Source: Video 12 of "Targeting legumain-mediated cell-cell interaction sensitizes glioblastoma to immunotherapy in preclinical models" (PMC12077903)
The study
The authors ask what legumain (LGMN), a protease made by macrophages in glioblastoma, does to the macrophages themselves and to the tumour cells, using cultured cells and mouse models.

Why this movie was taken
It belongs to a set of live recordings of macrophage movement with or without LGMN inhibitors. Videos 11 and 12 are the pair for human THP1 macrophages and the inhibitor RR-11a (20 nmol/L). Video 12 is probably the RR-11a-treated well and Video 11 its control, but the text does not say which is which. Cells were in a 96-well plate in an Incucyte imager, photographed every 15 min for 24 h; the 97 frames fit this. Single panel, grey transmitted-light-type image, no clock or scale bar. Coloured circles and lines are an overlay apparently from the TrackMate tracking software, not fluorescence. The colour code is not explained; it runs blue to red from left to right, so it should not be read as speed.

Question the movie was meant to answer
How do THP1 macrophages move over a day in this condition, and does their speed differ from that in the paired recording?

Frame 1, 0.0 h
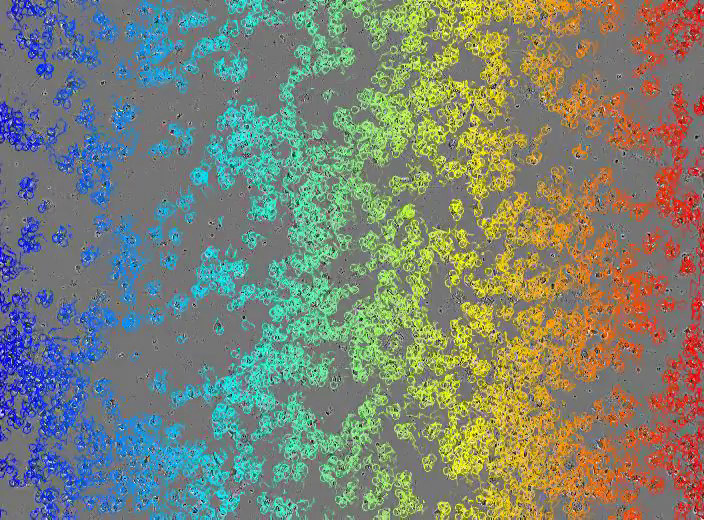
These are human THP1 macrophages, a leukaemia-derived monocyte line usually made adherent with phorbol ester, lying on the floor of a plastic well. Macrophages of this kind crawl by pushing out actin-rich protrusions, gripping the surface through integrins and pulling the rear forward with myosin. Legumain is a cysteine protease that cuts after asparagine, mainly in acidic endolysosomes. Work in other cells shows that it can also be secreted, help process matrix and engage integrins, so blocking it could plausibly alter adhesion or crawling. RR-11a inhibits its active site. This well was probably treated, but only comparison with the paired recording can show whether the drug changes speed.

At the start the macrophages are unevenly settled, with crowded, touching patches, smaller clusters and bare plastic between them. Clumped seeding or cell-cell adhesion could explain this, and one frame cannot separate them. The cells have open space to enter, and no shared front or wound edge gives them a direction. Track lines already accompany many cells, so they probably include later positions. Most are short and tangled close to their cells, with only a few longer excursions, which hints at local wandering rather than directed migration. The overlay hides most cell outlines, so shape and polarity cannot be judged reliably.

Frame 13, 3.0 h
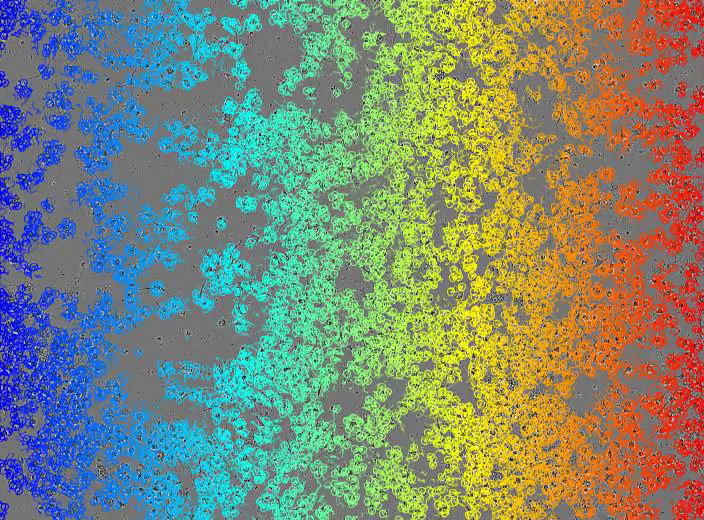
The macrophages are occupying more of the plastic around them, without moving together in any direction. The marked share of the well rises from about 47 to 63% in three hours, and it rises almost everywhere: from roughly 22 to 42% in the sparsest fifth and from 71 to 81% in the most crowded. The widest bare areas still keep open cores. Nearly all newly marked plastic touches groups already there, and hardly any new isolated cells appear, so late-settling cells are probably a minor source. This fits cells flattening and making short, poorly persistent crawls into adjacent space, probably through actin-driven protrusion and new integrin contacts.

Crawling within the field cannot by itself raise occupancy in sparse and crowded parts together. Division is unlikely to explain so fast a change: THP1 cells usually double in more than a day, and phorbol ester sharply reduces their entry into S phase (PMC7347797). The marked area may also overstate the spread, because isolated groups carry several overlapping circles, one cell may be detected more than once, and track lines build up over the first two hours. Nothing here yet reveals an effect of legumain inhibition on speed.

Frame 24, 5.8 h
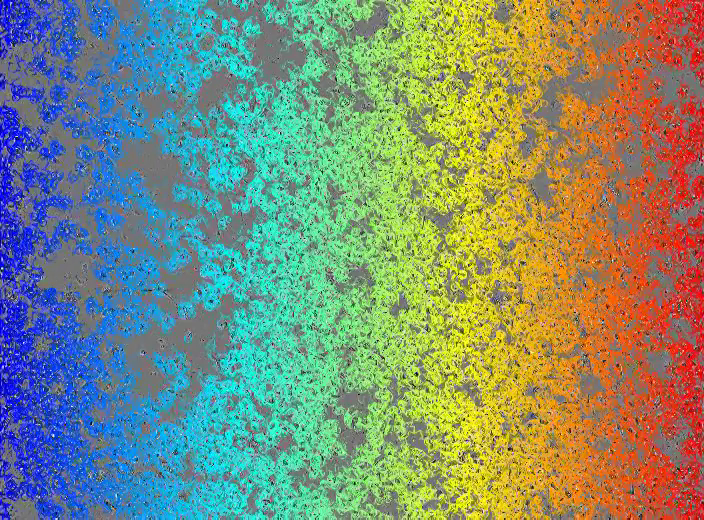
The macrophages are now narrowing the wide bare areas on the sparser side, while gaps in the crowded centre keep closing. Between 3 and 5.8 h the sparsest fifth of the well goes from about 42 to 62% marked, and neighbouring clusters join through ragged bridges, although the widest bare cores shrink only modestly. With no shared direction, this fits individual random crawling: cells at an edge have free plastic on one side, so undirected steps alone carry some of them outward. Contact with neighbours may bias protrusions toward open space, but the frames cannot test that.

The crowded patches do not thin as their surroundings fill; the most crowded fifth itself rises from about 81 to 88%. Redistribution alone should thin them, so something must add to the total. Cells are probably flattening over more surface, wandering enough to draw more track, or being detected more often as their texture increases. Some bare islands persist, so colonisation is incomplete. If this well received RR-11a, blocking legumain has not stopped movement; whether it changes speed still requires the paired recording.

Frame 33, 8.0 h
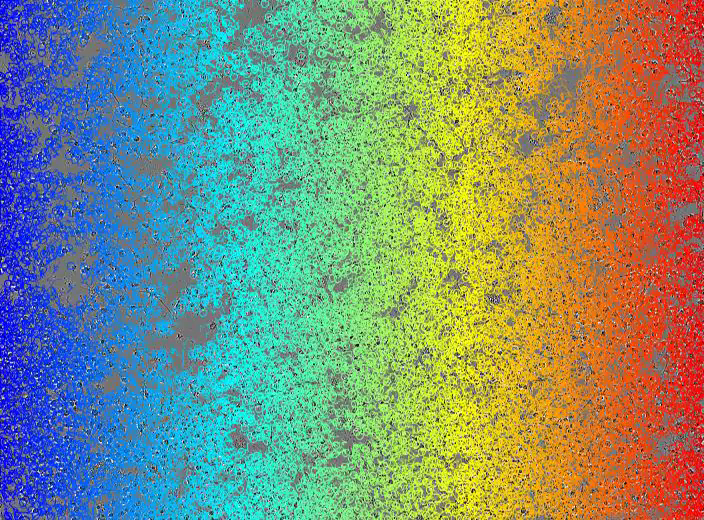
The macrophages keep spreading into the bare plastic by the same slow, undirected route: spaces on the sparser side shrink piecemeal from several edges, with no common heading, and the marked share of the well rises from about 76 to 85%. Crowded regions do not thin overall. One small gap in the crowded lower part, a remnant of the initial bare plastic that never fully closed, stops shrinking and begins to enlarge after about 7 h. Cells leaving its rim or drawing together could widen it, but the hidden outlines cannot show which.

At 8.0 h itself the layer abruptly looks finer and more even across the whole field, although at 7.75 h it still looked as before. The marked share hardly changes and the largest bare islands stay in place. Macrophages crawling independently would not rearrange in synchrony within 15 minutes, and the paired well sharpens at the same time point, so a focus change that alters detection is the likely cause. Tracked speeds across this jump may include false links and should not be credited to RR-11a.

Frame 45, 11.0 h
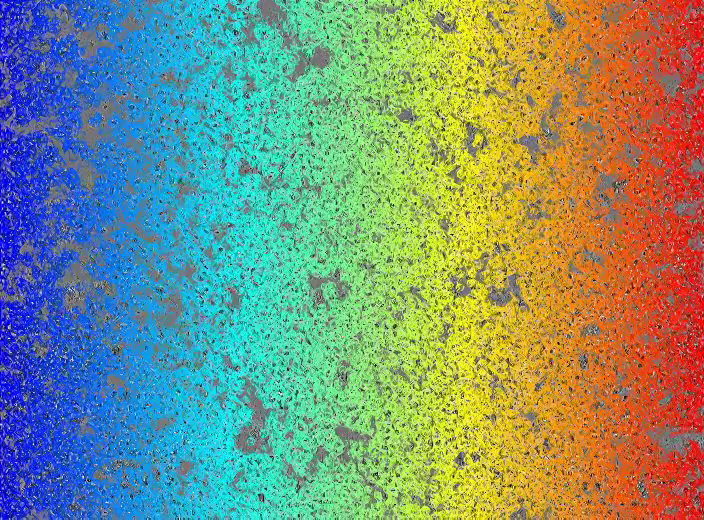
The macrophages are evening out across the well, mainly because they fill the remaining bare areas. The sparsest fifth rises from about 78 to 88% marked between 8 and 11 h. The widest clearing is still broad at 9 h, then breaks into islands and is mostly occupied by 11 h, with cells encroaching from several edges. Meanwhile, gaps enlarge and persist in the dense middle and lower layer; the large lower one more than doubles in area. These opposite local changes show that increasing detection or accumulating tracks cannot be everything, and fit cells shifting locally.

A simple exchange from crowded to sparse areas is not shown, however: the most crowded fifth stays about 92% marked and does not thin overall. Flattening, extra track or repeated detection could still supply much of the net filling. The opening gaps could reflect cells wandering out, myosin-driven contraction or neighbours adhering and clustering; hidden outlines prevent a choice. The field-wide fine texture at 8 h had largely reverted by 8.25 h, with a weaker repeat at 8.5 h, so it was brief and probably optical. Legumain's contribution remains untested here.

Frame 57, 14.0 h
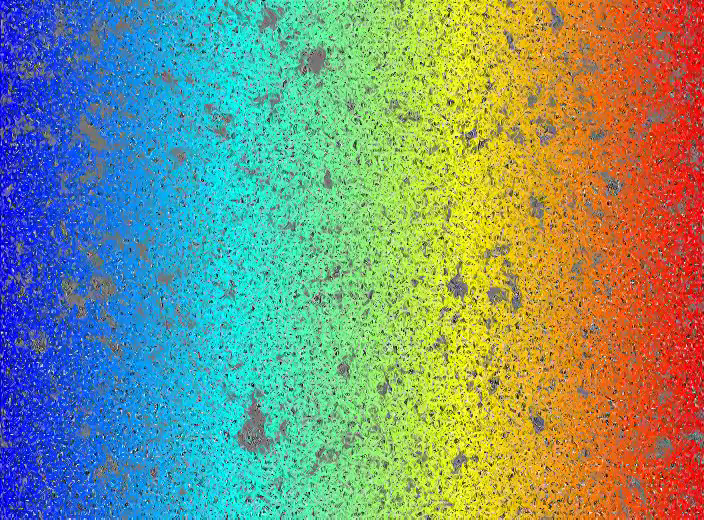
The macrophages are approaching an even, nearly full layer, and net filling is stopping. The marked share of the well rises from about 90 to 94% by 13 h and then levels off, as many narrow gaps on the once-sparser side close; sparse and crowded parts now differ little. Once almost every place is marked, occupancy can barely rise however fast the cells move. Cells entering and leaving a patch can also balance, so the plateau need not mean slower cells.

Gaps in the dense region behave differently. One near the middle breaks up and nearly closes by 14 h, as expected if wandering cells opened and refilled it. The large lower gap persists for all three hours and even grows slightly. Local adhesion, contraction or poorly adhesive plastic could keep cells out, but so could clumped cells that the tracker misses. At least one unmarked patch contains coarse, cell-like texture, so I should not have treated every gap as bare plastic. None of this isolates an effect of legumain inhibition.

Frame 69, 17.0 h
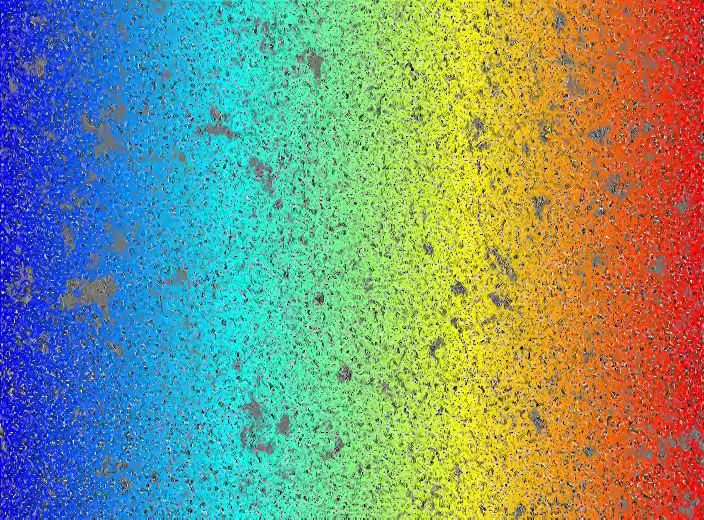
The macrophages have reached a shifting balance: the layer stays about as full overall, but cells keep exchanging places within it. The large lower gap, stable for hours, is invaded from its edges after about 15 h and is down to separate islands by 17 h, and a compact gap right of centre also shrinks. Meanwhile a new gap opens in the upper, left-of-centre part of the layer from about 15.5 h and grows, and a neighbouring one lengthens. This supports the earlier point that slower redistribution need not mean slower cells.

Because the lower gap refills, permanently non-adhesive plastic is now an unlikely cause there; cells probably left it and wandered back. On the once-sparser side, though, ragged openings merge by about 15.5 h into one blocky patch that then persists. Neighbours may be pulling together through adhesion and myosin contraction, or clumped cells there may be going undetected. Neither can be tied to legumain inhibition from this well.

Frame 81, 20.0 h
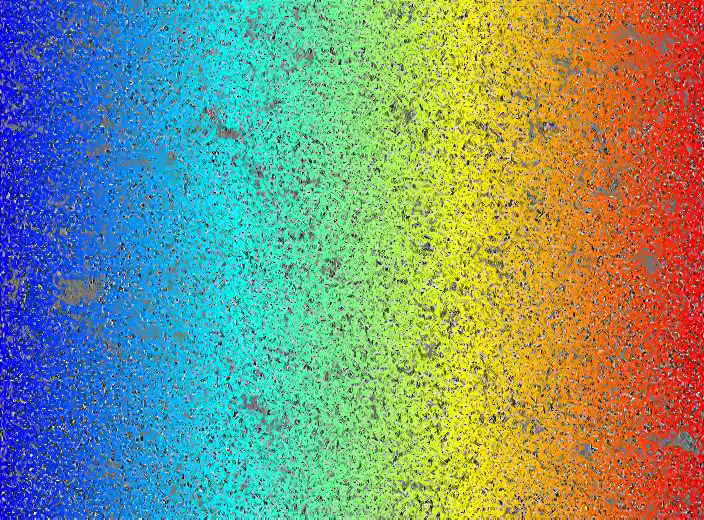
The macrophages hold the shifting balance reached by 17 h, with slow local exchange and no common heading. Until about 19.5 h, several gaps on the once-sparser side shrink in small, uneven steps, as expected if individual cells wander in from the edges. Compact gaps meanwhile open or grow below centre, in the upper right part of the layer and toward the right edge, so clearing and filling continue together. The upper gaps left of centre mostly hold, and the large lower gap is reduced to remnants. The blocky patch persists, and its grainy interior and straight margins make undetected cells at least as plausible as adhesion and contraction keeping cells out.

Two synchronous changes are poor evidence of cell behaviour. For one frame at 18.5 h the whole layer sharpens into fine, separate bodies, and at 20.0 h widely separated gaps shrink together, although they were still open at 19.75 h. Independent crawlers should not act in step across the well, and the paired well sharpens at 18.5 h too, so altered focus or detection is likelier. Speeds across these steps deserve caution, and they offer no evidence about legumain inhibition.

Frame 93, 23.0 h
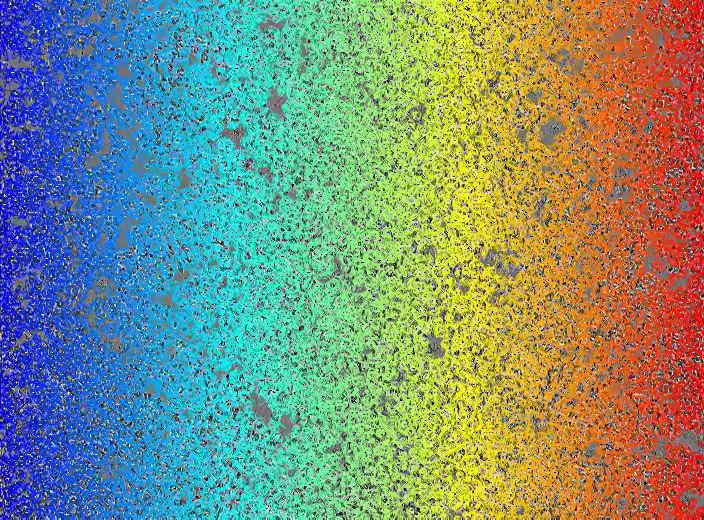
The macrophages still exchange places locally, but the patchier look that develops across the whole layer is not good evidence that they are loosening. The compact gap below centre and others that shrank at 20.0 h are back by 20.25 h, in about their old places. Crawling cells would hardly fill and vacate distant sites within 15 minutes, so the 20 h change was probably a passing detection or focus change.

Mainly after about 21.5 h, the marked share falls from about 92 to 88%, almost everywhere at once. The tracks appear to be drawn only for a few hours around each moment, so lines to later positions should run out near the end of the recording, uncovering the cells; the paired well fades over the same hours. Cell departure or contraction could add to this but cannot be separated. More local changes are better evidence of movement: a compact clearing in the upper right part of the layer and one of the lower remnants enlarge more than most others. The blocky patch is encroached on and breaks up by 23 h, against the general thinning, so cells probably entered it or became detectable there. Legumain's role still needs the paired recording.

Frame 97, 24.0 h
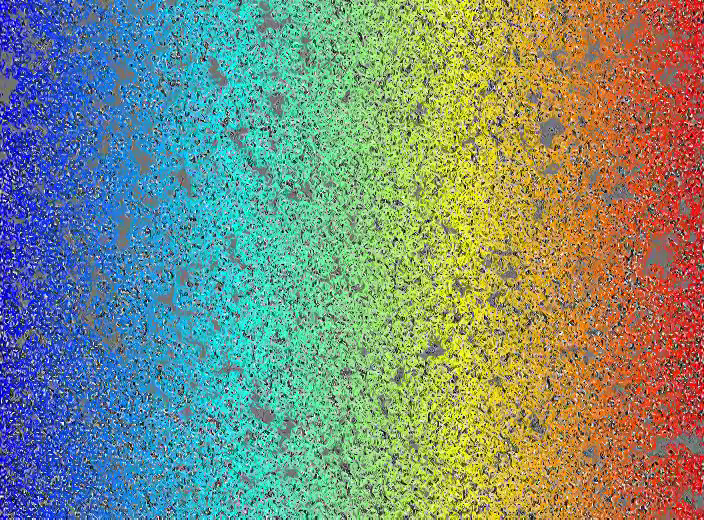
The macrophages end the day with no front, common heading or renewed large-scale spreading. Over this last hour the marked share falls from about 88 to 82% across nearly the whole field, and the paired well also thins. This is most simply the tracks running out at the end of the recording, not cells leaving. Against that background, the compact clearing in the upper right part of the layer mostly holds, a clearing near the right edge gathers into a larger opening, a narrow one left of centre at the top widens, and the lower remnants and the gap below centre mainly change shape. Short, undirected steps by cells at the edges or local contraction could contribute, but vanishing track lines would also widen gaps.

For one frame, at 23.75 h, small, separate, rounded bodies resolve across the field, then blur again. A shape change that brief and field-wide is probably sharper imaging. It does not show whether the cells are rounded or flattened, because circles still mask thin margins and protrusions. One unmarked patch then holds grainy, cell-like material, supporting undetected clumped cells there. If RR-11a was present, it did not keep the bare areas open; any effect on speed needs a calibrated comparison with Video 11.

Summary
Macrophages crawl by pushing out actin-rich protrusions, gripping through integrins and retracting the rear with myosin. Here, THP1 macrophages began in uneven patches (0 h) and spread over bare plastic without a front or common heading. The marked share of the well rose from about 47% at 0 h to 63% at 3 h, 85% at 8 h and 94% at 13 h. It grew outward from existing groups and rose in sparse and crowded regions alike. Local gaps in the dense layer enlarged from about 7 to 11 h, but crowded regions did not thin overall. From about 13 h the layer was nearly full, while local exchange continued: the large lower gap persisted for hours, then broke up by 17 h as others opened. The field-wide thinning after about 21.5 h is probably mostly track lines running out at the end of the recording.

Undirected crawling explains the lack of direction and the gap turnover, but not the net gain in occupancy by itself. Flattening, more track or extra detections probably add to it; late settling looks minor. Brief field-wide changes at 8.0, 18.5, 20.0 and 23.75 h are more likely focus or detection effects, and those at 8.0 and 18.5 h also occur in the paired well. Legumain's activity was never visible.

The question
Partly. The macrophages appear to move by short, local, poorly directed steps: filling from several edges through 11 h and gap turnover at 11–20 h support this. The evidence is mostly population-level, because circles and tracks hide the cells and individual paths could not be followed.

The speed comparison is not answered. Neither recording gives readable speeds or a scale. The paired well (Video 11) starts much sparser, about 21% marked, and climbs to about 74% by 20 h without reaching an even layer. Starting density therefore differs as well as the presumed treatment, and filling cannot be read as a drug effect. In other work, legumain knockdown roughly halved invasion of phorbol-treated THP1 cells in a transwell assay (PMC6930372), but that is a different test. If this is the RR-11a well, spreading persisted with the inhibitor; whether the cells were slower, faster or unchanged is unknown. The plateau after 13 h does not show slowing, since a nearly full layer cannot fill further.

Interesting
1. Occupancy doubled while crowded regions also filled (0–13 h), so redistribution within the field cannot be the whole process. Flattening, longer local tracks or repeated detection could contribute; division is less likely at this pace. Confidence that there is more than redistribution is high, but low for which cause. Count labelled nuclei, measure cell area and use EdU to test for division.

2. Gaps enlarged in the dense layer while sparse areas filled (8–11 h), and some later refilled (the lower gap, by about 17–18 h). Wandering, neighbours adhering and contracting, or clumped cells escaping detection are all possible. Confidence in each is low. Image membrane-labelled cells without the overlay, with and without a myosin inhibitor.

3. New occupancy appeared almost only beside existing groups. Edge spreading or short crawls could suffice, or contact may steer protrusions toward free space; steering is a guess. Label nuclei sparsely, then compare headings with local density and simulated random walks, using wells matched for starting density with and without RR-11a.

